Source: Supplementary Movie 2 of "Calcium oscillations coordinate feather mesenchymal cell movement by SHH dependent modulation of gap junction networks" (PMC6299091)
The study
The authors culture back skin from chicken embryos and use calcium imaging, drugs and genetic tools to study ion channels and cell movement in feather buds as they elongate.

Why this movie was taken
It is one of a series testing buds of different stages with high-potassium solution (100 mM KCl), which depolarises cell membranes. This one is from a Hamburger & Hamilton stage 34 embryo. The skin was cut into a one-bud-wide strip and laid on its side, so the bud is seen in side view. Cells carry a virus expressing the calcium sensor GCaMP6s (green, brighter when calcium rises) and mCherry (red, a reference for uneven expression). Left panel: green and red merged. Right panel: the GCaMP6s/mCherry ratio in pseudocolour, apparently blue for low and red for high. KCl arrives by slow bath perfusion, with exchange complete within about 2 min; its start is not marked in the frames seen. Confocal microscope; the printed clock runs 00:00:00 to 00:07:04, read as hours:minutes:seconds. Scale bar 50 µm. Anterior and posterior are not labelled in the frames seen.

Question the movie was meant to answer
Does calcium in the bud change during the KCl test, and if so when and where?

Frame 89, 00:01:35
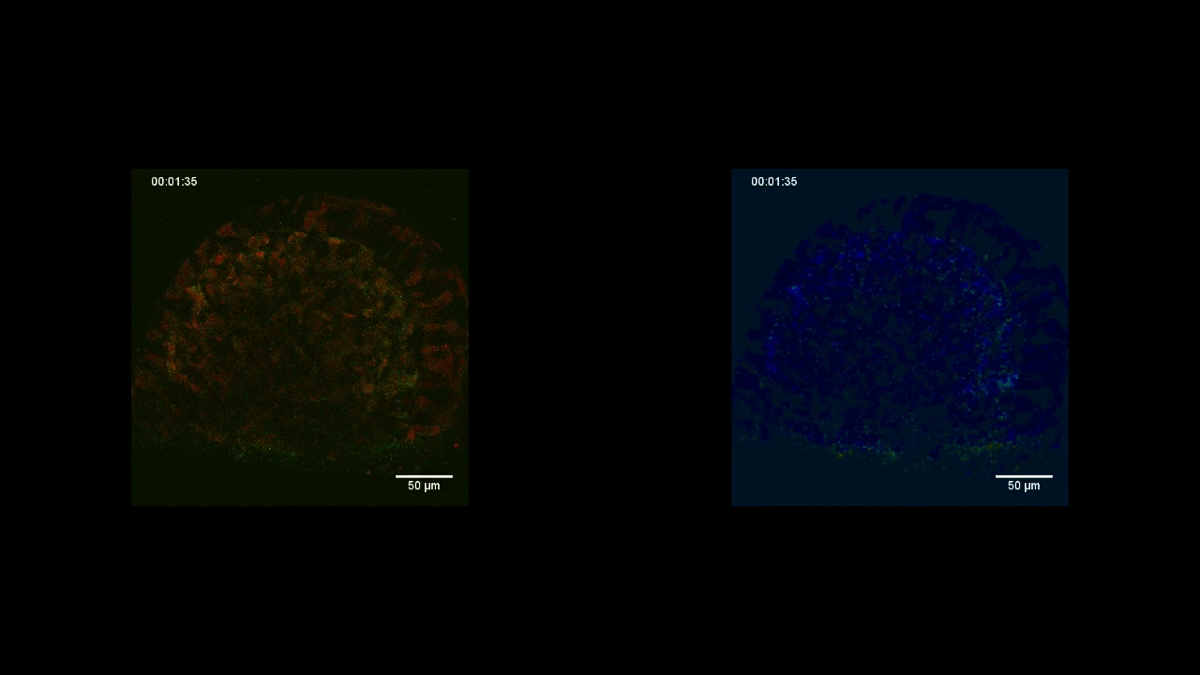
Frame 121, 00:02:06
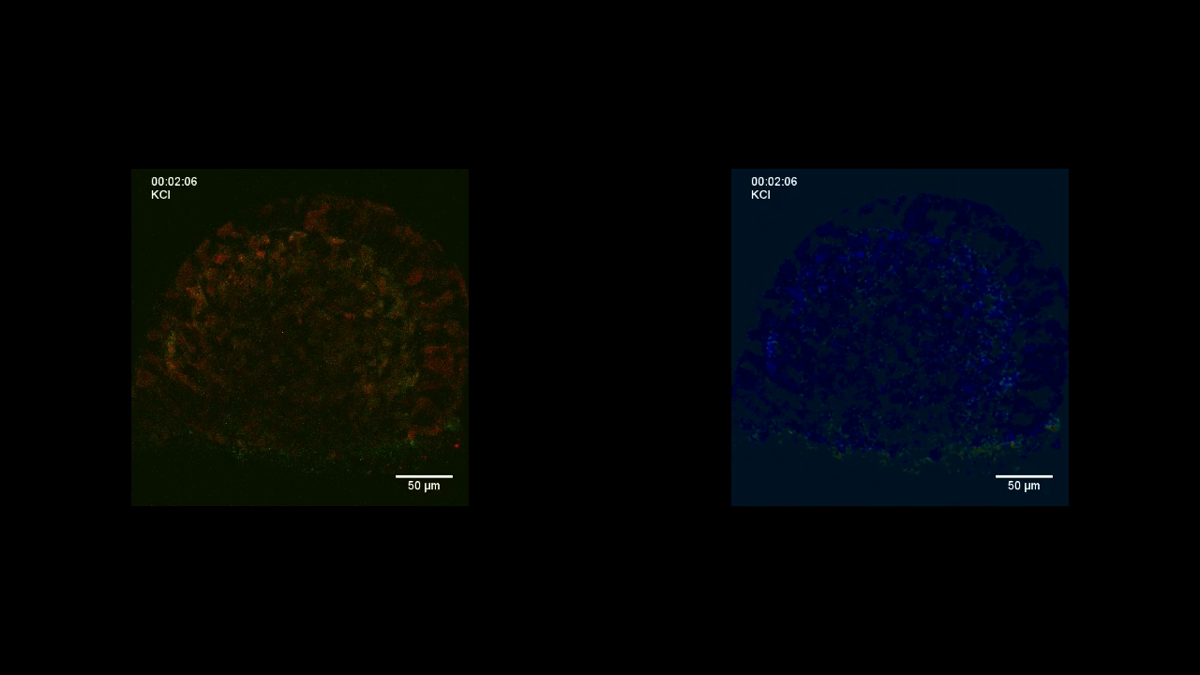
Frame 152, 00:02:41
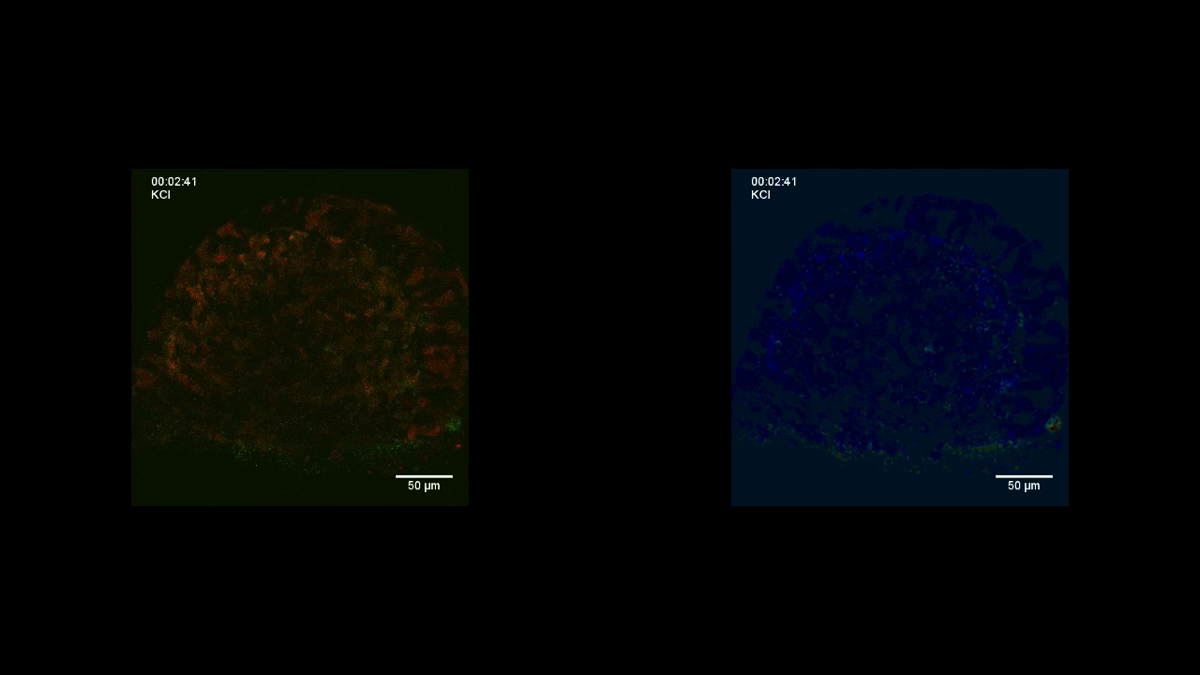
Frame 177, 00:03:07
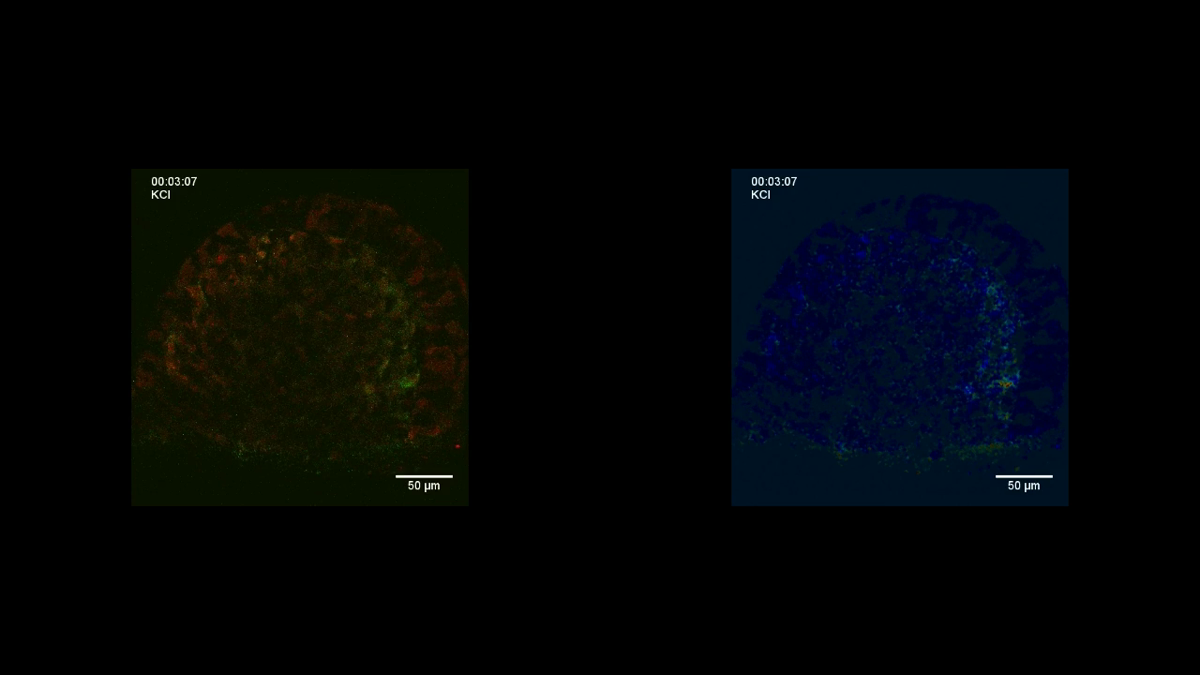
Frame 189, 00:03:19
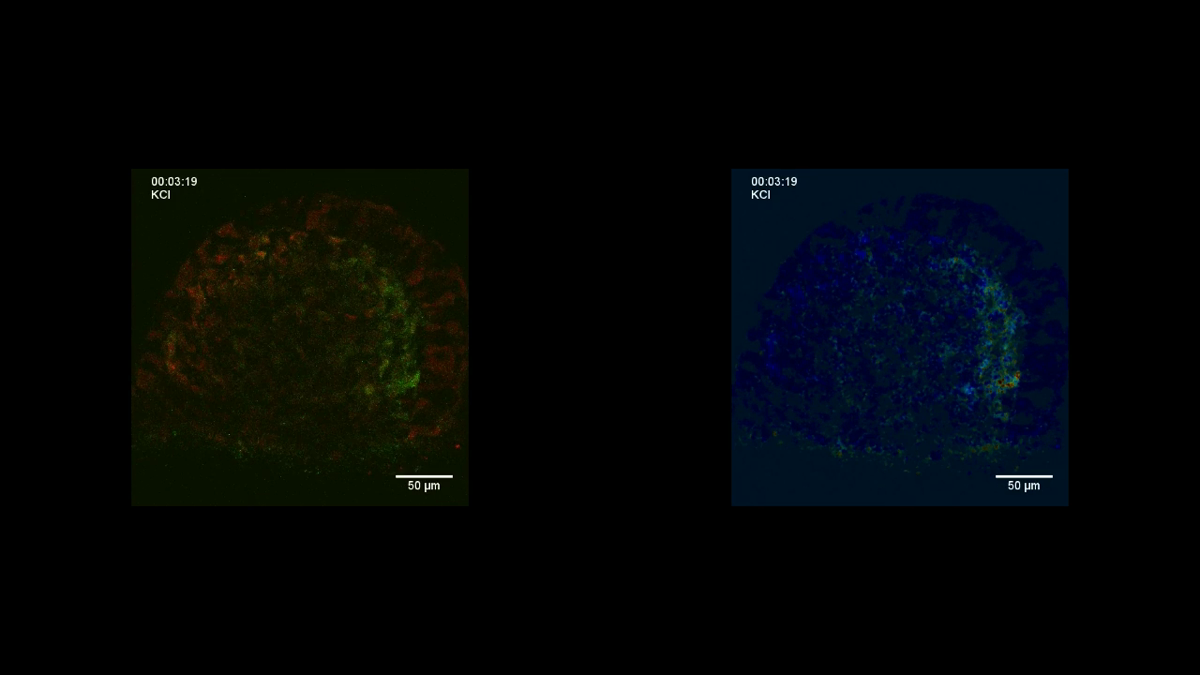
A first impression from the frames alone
Collective calcium-signal dip during KCl wash-in, before the rise. Seen: after slow drift to about 2:28, GCaMP6s falls by about 30% in the flank and core by 2:48 (measured in earlier notes), and the ratio image is darkest at frame 161. The same flank then brightens from about 2:54. mCherry changes little. The simple high-potassium scheme predicts only a rise. The fall is too abrupt and regional for bleaching alone. Guess: mild depolarisation first weakens the pull on calcium through channels open at rest (CRAC-type or other leak), showing a resting influx in this mesenchyme, and stronger depolarisation then opens voltage-gated channels. Alternatives are a pH, flow, focus or swelling effect of the new solution.

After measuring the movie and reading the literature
Calcium dips before potassium raises it
In this cut strip of embryonic chicken skin, and in two of three other strips checked (one only weakly), calcium signal in the feather bud's inner cells fell shortly before high potassium raised it; the dip is already visible in the paper's own plotted trace, and its cause in tissue is untested.

The tests that would settle the cause (a sham solution switch, a CRAC blocker during KCl, a voltage dye) were not available, and the nearest drug test goes against the simple explanation: a nifedipine-treated explant shows no unmasked calcium fall. What can be confirmed is the dip itself.

Potassium depolarises the cells of a cultured feather bud, and the expected response is calcium entry through voltage-gated channels. In this bud calcium signal falls first. The movie holds only about 135 distinct images. On those, the ratio of GCaMP6s to mCherry stays near level for about 30 s after the KCl label appears, then drops by 24% in the responding flank and 35% in the core within about 20 s, with the minimum at about 2:47-2:50 and the rise at once after. In flank and core the fall is steeper than any spell before KCl; in distal mesenchyme it is not. Allowing for baseline drift, its size is nearer 15-22%, and after washout the ratio ends below the dip, so this is a notch on a falling baseline.

Is it optical? mCherry loses 4-7% over the dip, drifts reversibly through the movie, and its change map partly matches the dip map, so some of the fall may be movement. The best evidence against an artefact is Movie 14, where the flank falls 20% with flat mCherry. Counting all movies, the dip appears in 3 of 4 strips (Movie 3 only 7%; Movie 1 not) and in 0 of 2 explants.

The reader's explanation, that depolarisation first weakens calcium entry through channels open at rest, is plausible but untested in tissue. The paper's dissociated cells support it: 42 of 73 fall on KCl, the fall survives nitrendipine, and lanthanum lowers resting calcium. A mixture of falling and rising cells, as in Fig. 3g, would give the same average. Declining spontaneous activity, early hyperpolarisation and a solution effect remain possible.

Little is left as new. Fig. 2c plots this bud with the notch visible. The text attributes KCl-induced decreases to inwardly rectifying CRAC channels and reports biphasic responses in strips, and the review file discusses the focus artefact and the explants. What I did not find stated is that the fall can come before the rise. The image of Supplementary Fig. 8 could not be opened, so even that may be drawn there. The observation is sound; the finding is largely the paper's own.

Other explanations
1. Ending of spontaneous calcium activity. For: baseline declines before KCl in this strip (the flank ratio fell about 15% between 60-80 and 100-118 s) and early in other strips; the paper describes spontaneous oscillations; the washout level lies below the dip. Against: in flank and core the fall is steeper than any before KCl and follows a plateau; minima fall at about 154-180 s in three strips. About 20%.
2. Solution effects (osmolarity, pH, flow). For: no sham switch was available. Against: both solutions are stated as pH 7.2 and 290-300 mOsm with equal Ca2+; the explant switched to KCl+nifedipine shows no fall. The listed salts would sum to slightly more than Ringer's (inference). About 12%.
3. Focus or tissue movement. For: slow mCherry drift and rho 0.49 between dip and mCherry maps in the main movie. Against: mCherry changes 4-7% while GCaMP falls 27-39%; Movie 14 flank dips with flat mCherry and unchanged sharpness. About 10% as main cause.
4. Early K+ hyperpolarises cells (inward-rectifier K+ channels or the sodium pump), closing voltage-gated Ca2+ channels open at rest, or mild depolarisation inactivates T-type window current. No test available. About 7%.
5. Bleaching. Against: abrupt, regional and followed by a rise. Under 1%.

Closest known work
PMC6299091 (source, opened): nearest. Same bud and dip drawn in Fig. 2c; the CRAC/depolarisation explanation given for decreases in cultured cells and invoked for biphasic responses in strips. Left as possibly new: only the order (fall before rise) and the spread over flank and core in 3 of 4 strips, and even this may be in Supplementary Fig. 8a, which I could not view.
PMC7408270 (opened, selected passages): in C2C12 cells hyperpolarisation increases constitutive Ca2+ entry, the same driving-force principle from the other direction; no high-K+ dip in the passages read.
PMC3932444 (abstract only): review of STIM1/VGCC/CRAC regulation; background.
PMC11161087 and PMC8214094 (abstracts only): gap junctions and electric current in feather patterning or orientation; the abstract openings seen mention no KCl calcium dip.

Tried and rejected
Repeated or held frames: found and removed, dip remains. Black-level changes: outside background steady; the step in one background box is the KCl caption. Background choice: changes size, not presence. Loss of focus: sharpness nearly unchanged. Linear-drift extrapolation: shrinks the dip but does not remove it. The automatic minimum search also flagged Movie 4 (including its core, -10%) and several flat regions, at the start of the window or through overshooting extrapolation of a rising baseline; I judged from the traces that these are not pre-rise dips like the main one, but in Movie 4 a small wobble before the main rise keeps this a judgement. Core regions of Movies 14 and 3 show only about -3% in fixed windows. A first script ran out of memory and a print error stopped another; both were rerun.

